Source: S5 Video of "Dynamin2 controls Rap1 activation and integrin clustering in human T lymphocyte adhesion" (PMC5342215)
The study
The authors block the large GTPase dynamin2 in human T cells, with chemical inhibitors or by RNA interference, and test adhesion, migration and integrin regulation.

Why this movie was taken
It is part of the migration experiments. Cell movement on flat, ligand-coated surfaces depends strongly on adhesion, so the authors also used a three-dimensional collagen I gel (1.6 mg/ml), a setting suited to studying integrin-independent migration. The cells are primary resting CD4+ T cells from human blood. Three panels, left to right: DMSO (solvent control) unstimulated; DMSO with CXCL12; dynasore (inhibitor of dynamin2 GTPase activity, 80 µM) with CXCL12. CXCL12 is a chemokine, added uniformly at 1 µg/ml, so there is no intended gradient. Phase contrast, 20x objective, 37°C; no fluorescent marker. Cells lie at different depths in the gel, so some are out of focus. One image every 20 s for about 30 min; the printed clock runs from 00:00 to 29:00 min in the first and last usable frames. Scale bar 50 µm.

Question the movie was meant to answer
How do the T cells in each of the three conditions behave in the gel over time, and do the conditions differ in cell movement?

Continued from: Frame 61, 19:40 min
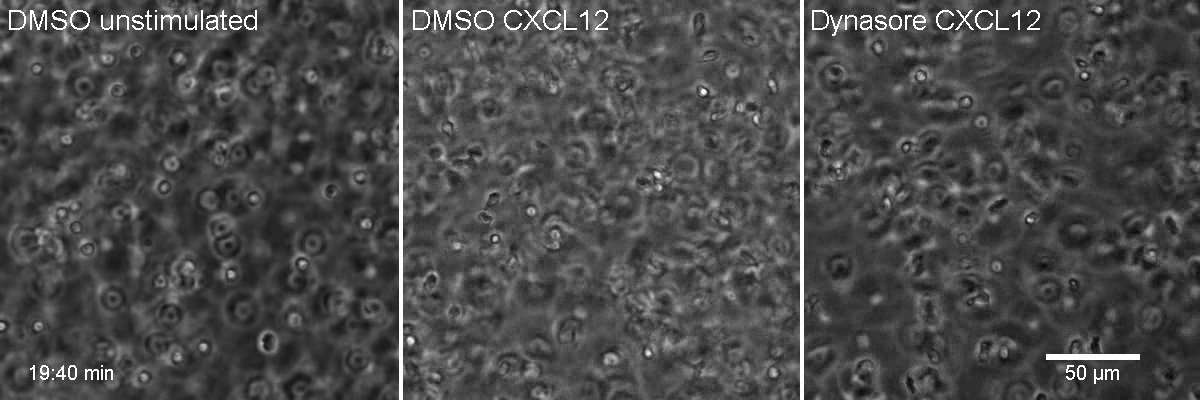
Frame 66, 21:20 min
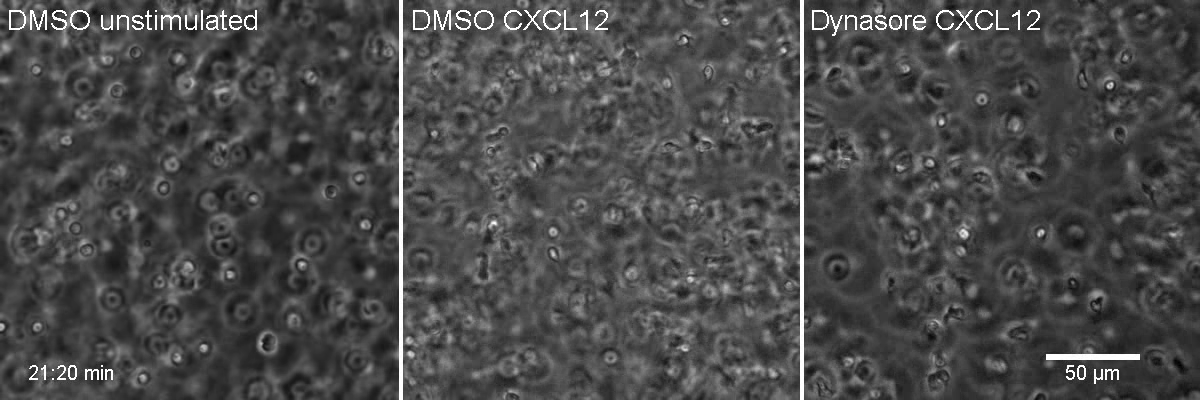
CXCL12-stimulated T cells again separate from a passive neighbour without moving it. In the solvent control, a dark, angular cell overlaps a round one, then becomes compact beside it and ends as a small spindle about 11 µm from its centre. The round cell stays within about 1 µm throughout. The separation is slow, only about 4 µm in the last 60 s, which suits a cell rebuilding its front before leaving, though partial travel in depth would look similar. To one side, several cells regroup from angular to compact outlines, and one then stretches into a rod, but their paths cross too closely to track.

With dynasore, two bright cells, each probably the same throughout, creep about 10 µm in 100 s (roughly 6 µm/min). Nearby, a compact pair holds its place for about a minute before giving way to elongated bodies. Slow travel and pausing both have counterparts in the control, so they do not reveal a drug effect by themselves. Unstimulated cells stay put.

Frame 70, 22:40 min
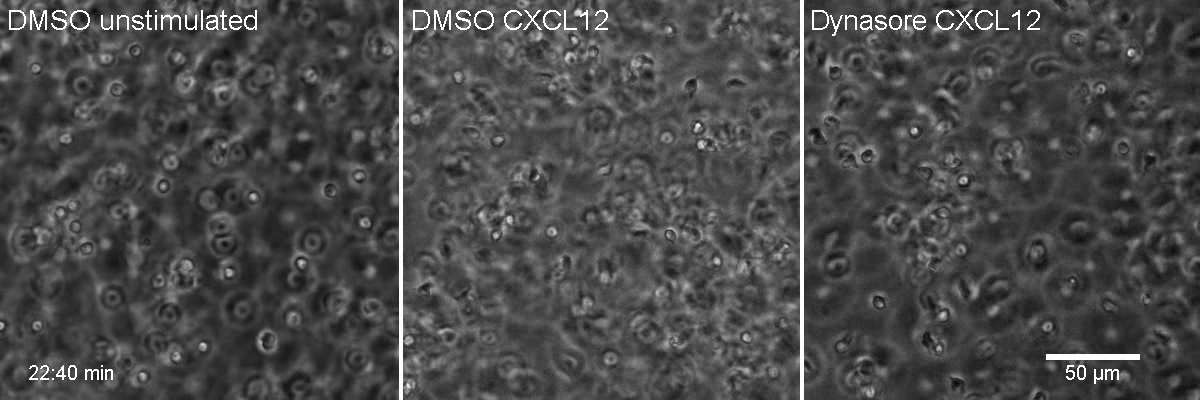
CXCL12-stimulated T cells still alternate bursts of travel with sudden stops. In the solvent control, a dark, angular cell hardly moves at first, advances about 7 µm in 20 s, then stops within about 1 µm as it rounds up. That order suggests its actin front collapses once the step is complete. A nearby cell, probably the same throughout, changes from round to angular to spindle-shaped and keeps roughly one heading for about 16 µm in 60 s, so polarity can strengthen during travel.

Two elongated control cells meet end to end within 20 s, form one long outline, then fold into a compact, bright pair that stays for at least 20 s. Contact or overlap in depth could explain this.

With dynasore, elongated cells regroup and several bright bodies leave their sites, so motility persists. One out-of-focus treated cell stays within about 2 µm, so non-movers occur here too, as in the control. Unstimulated cells stay put.

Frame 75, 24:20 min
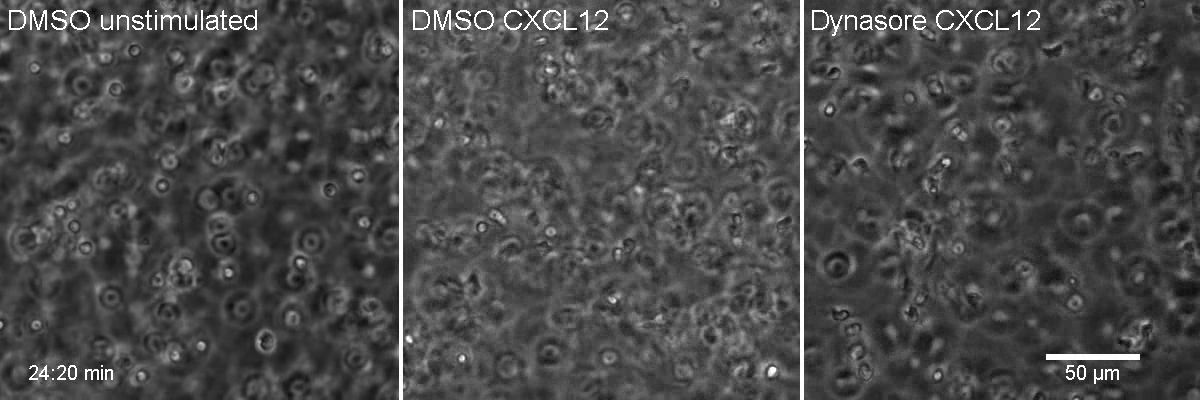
CXCL12-stimulated T cells can close on a neighbour and keep moving once they touch it. In the solvent control, a round cell, probably the same one throughout, shifts from compact to angular outlines and covers about 20 µm in 100 s (12 µm/min), with its largest step, roughly 8 µm, just before it meets the cell ahead. That leading cell had slowed to about 4 to 5 µm in 40 s. The two form a doublet, then swing to a new angle while both advance another 4 to 6 µm. They may share a passable collagen channel, although coincidence or brief adhesion is possible. Nearby, a small cell shifts about 10 µm in 60 s while still looking round, so roundness alone does not identify a non-responder.

With dynasore, several bright, compact cells leave their sites and dark, angular or elongated ones appear elsewhere, while one out-of-focus cell holds its place. Motility persists, with speeds still uncompared. Unstimulated cells stay put.

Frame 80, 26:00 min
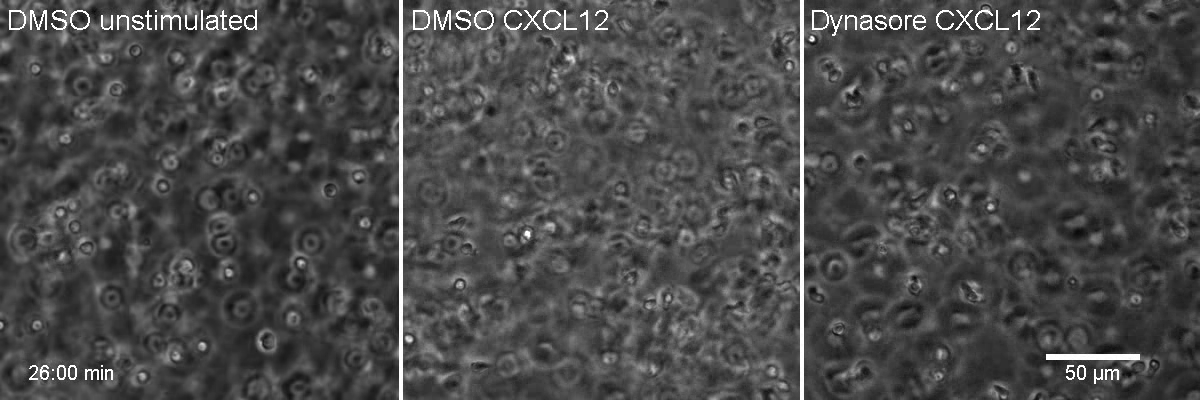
Under dynasore, CXCL12-stimulated T cells can still come apart from close neighbours and leave on diverging paths. An elongated treated doublet folds within 40 s into a broad, dark, lobed body, which gives way to two pointed cells about 9 µm apart. Over the last 40 s the gap reaches about 17 µm, as one stays elongated, shifts roughly 8 µm and fades, while the other moves about 4 µm and rounds up. If these are the same pair, rear release and actin repolarisation survive the drug, although overlap in depth could mimic the contact. Another treated cell, probably the same throughout, travels about 9 µm in 60 s. A bright one advances about 13 µm in 80 s and joins a neighbour.

Elsewhere in the treated gel, a dark cell changes from arched to round yet stays within about 1 µm, so protrusion and travel are uncoupled here too, as in some control cells. Control cells again occupy new sites. Unstimulated cells stay put, apart from one blurred cluster whose members rearrange, so a rare resting cell may move without added CXCL12.

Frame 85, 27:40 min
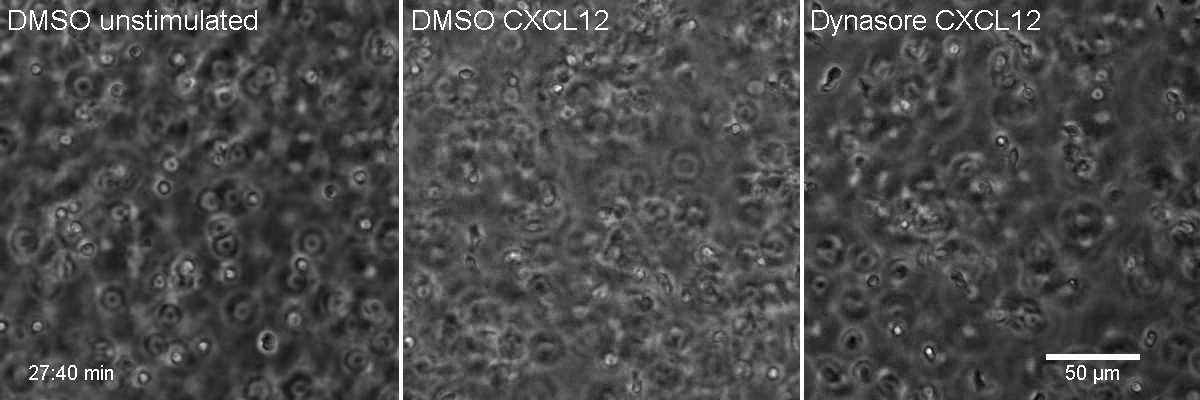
CXCL12-stimulated T cells continue to differ in how well they turn protrusion into travel. In the solvent control, one cell, probably the same throughout, goes from arched to two-lobed to oval and then elongated, advancing about 12 µm in 80 s (9 µm/min) and slowing slightly at the end. A nearby compact cell probably curves onto a new heading without a clear stop, which fits its actin front shifting gradually around the cortex. A third begins with a thin extension and contracts into a bright body within 20 s, then stays within about 3 µm for the last minute, perhaps because myosin-driven contraction outlasts its front. An out-of-focus round cell holds its place within about 1 µm while an overlapping neighbour leaves.

With dynasore, elongated cells occupy new sites, so motility persists near the end of the recording. One bright treated cell stays within about 2 µm for the last minute, a pause matched in the control. Unstimulated cells stay put.

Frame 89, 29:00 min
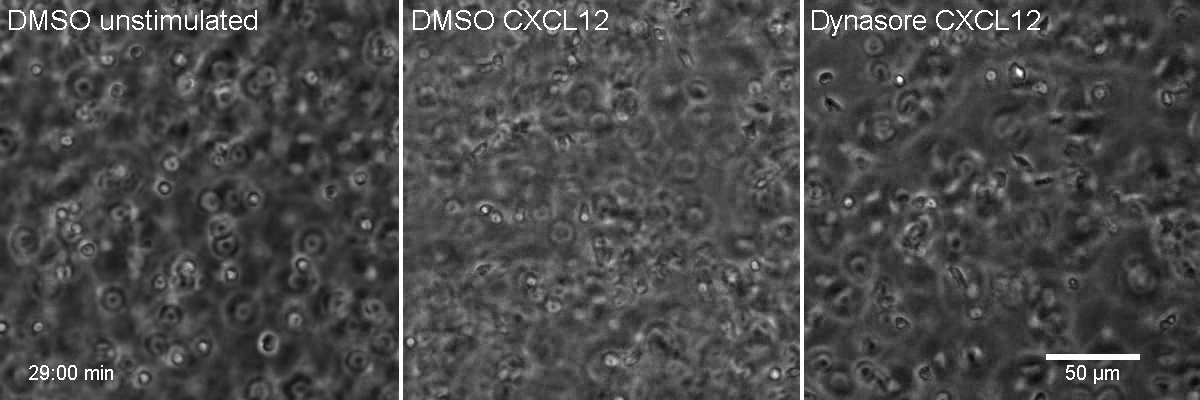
CXCL12-stimulated T cells are still crawling when the recording ends. The control pattern turns over only slightly more slowly in the last three minutes than in mid-recording, and still faster than in the first three, so any desensitisation is mild. In the solvent control, one cell, probably the same throughout, goes from arched to oval and advances about 7 µm in 40 s. It then rounds up and nearly stops for 20 s before stretching and leaving sideways by about 5 µm, which again fits front collapse and repolarisation before a turn. Another covers about 17 µm in 80 s (13 µm/min), turning without a clear stop. A thin, bright cell rounds up and slows.

With dynasore, dark, elongated cells occupy new central sites, while an elongated one becomes compact within about 3 µm of where it was.

Nearly all unstimulated cells have kept their relative places; only one blurred cluster clearly rearranged, late on. CXCL12 is therefore what mobilises the control cells. Dynasore leaves motility visibly intact, though not identical. On average the treated pattern keeps 0.60 of its correlation over 20 s against 0.46 in the control, but the two are nearly equal by 80 s (0.17 and 0.15). Treated cells may be slightly slower, or more of them may pause, and cell depth also affects this measure. Blocking dynamin2's GTPase activity, if complete, does not abolish movement in collagen.

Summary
Resting CD4+ T cells barely explore collagen by themselves: from 00:00 to 29:00 nearly all unstimulated cells kept their relative places and mostly round shapes, apart from a shared drift of about 5 µm in the first nine minutes and one blurred cluster that rearranged late. CXCL12 is known to signal through CXCR4 and Gi to polarise actin at the front and myosin II at the rear. With uniform CXCL12, control cells were partly irregular at 00:00, crawling by 01:40, increasingly active over the first ten to fifteen minutes and still crawling at 29:00. They stretched, compacted, paused, turned and took diverging routes, as chemokinesis predicts. Apparent speeds in followed cells were mostly 5 to 17 µm/min, within the known range for T cells in collagen (average 7, peaks near 20 µm/min) [PMC2276041]. Dynasore-treated cells also became more active with time, polarised, rounded up, recovered and left (14:40 to 16:00), including a probable 23 µm run in 80 s near 17:20. Protrusion and rear release therefore probably stay coordinated under the drug. These molecular steps are inferred from shape, and travel in depth was not measured.

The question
The movie answers it largely. Over 20 s the unstimulated gel keeps 0.97 of its pattern correlation, control CXCL12 0.46 and dynasore with CXCL12 0.60, so both stimulated gels move and the unstimulated one does not. The treated pattern changes somewhat more slowly, but the gap nearly closes by 80 s and shrinks further when coarser image texture is allowed for. Any slowing is modest and could reflect speed, more pausing cells or cell depth; persistence and moving fraction were not tracked. On ICAM-1, in the study's companion two-dimensional movie, 80 µM dynasore left CXCL12-treated cells round and as static as unstimulated ones (0.96 over 15 s, against 0.49 in solvent control). The drug dose is thus active on such cells, and its effect is severe where movement needs adhesion but slight in collagen. Limits remain: one field per condition, no dynasore-only panel here, no direct readout of dynamin2 activity, and known off-target effects of dynasore on actin and cholesterol [PMC4396812].

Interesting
1. Some cells did not move: one round control cell stayed within about 2 µm for roughly 25 min while neighbours touched it (14:40, 21:20), and one treated cell shifted less than 5 µm in 29 min. Yet another round control cell, still for over three minutes, began crawling near 08:30. Some non-movers are therefore late or intermittent responders; others may have low CXCR4, be trapped or be dying. Spherical non-migrating T cells are also known in collagen [PMC2276041]. Confidence in the heterogeneity is high, in its cause low. Test with CXCR4, subset and viability dyes during long 3D tracking.

2. Motility lasted 29 min in uniform CXCL12, with and without dynasore. CXCR4 uptake is largely clathrin-mediated in other cells [PMC6518350], a route that usually needs dynamin, and CXCR4 mutants with delayed uptake go with enhanced chemotaxis [PMC2779657], so receptor internalisation may not be needed to sustain crawling. Confidence in persistence is high, in this explanation low. Test by measuring surface CXCR4 and speed together, with dynamin2 knockdown, CXCR4 blockade and CXCL12 washout.

3. Cells rounded and paused before turning or leaving in the control (07:40, 29:00) and under dynasore (14:40 to 16:00), while other control cells turned without a stop (14:40). This could mean front collapse versus gradual front steering, or different pore obstacles. Confidence is moderate for the two patterns, low for the mechanisms. Test with labelled F-actin, myosin II, nuclei and collagen imaged in 3D.

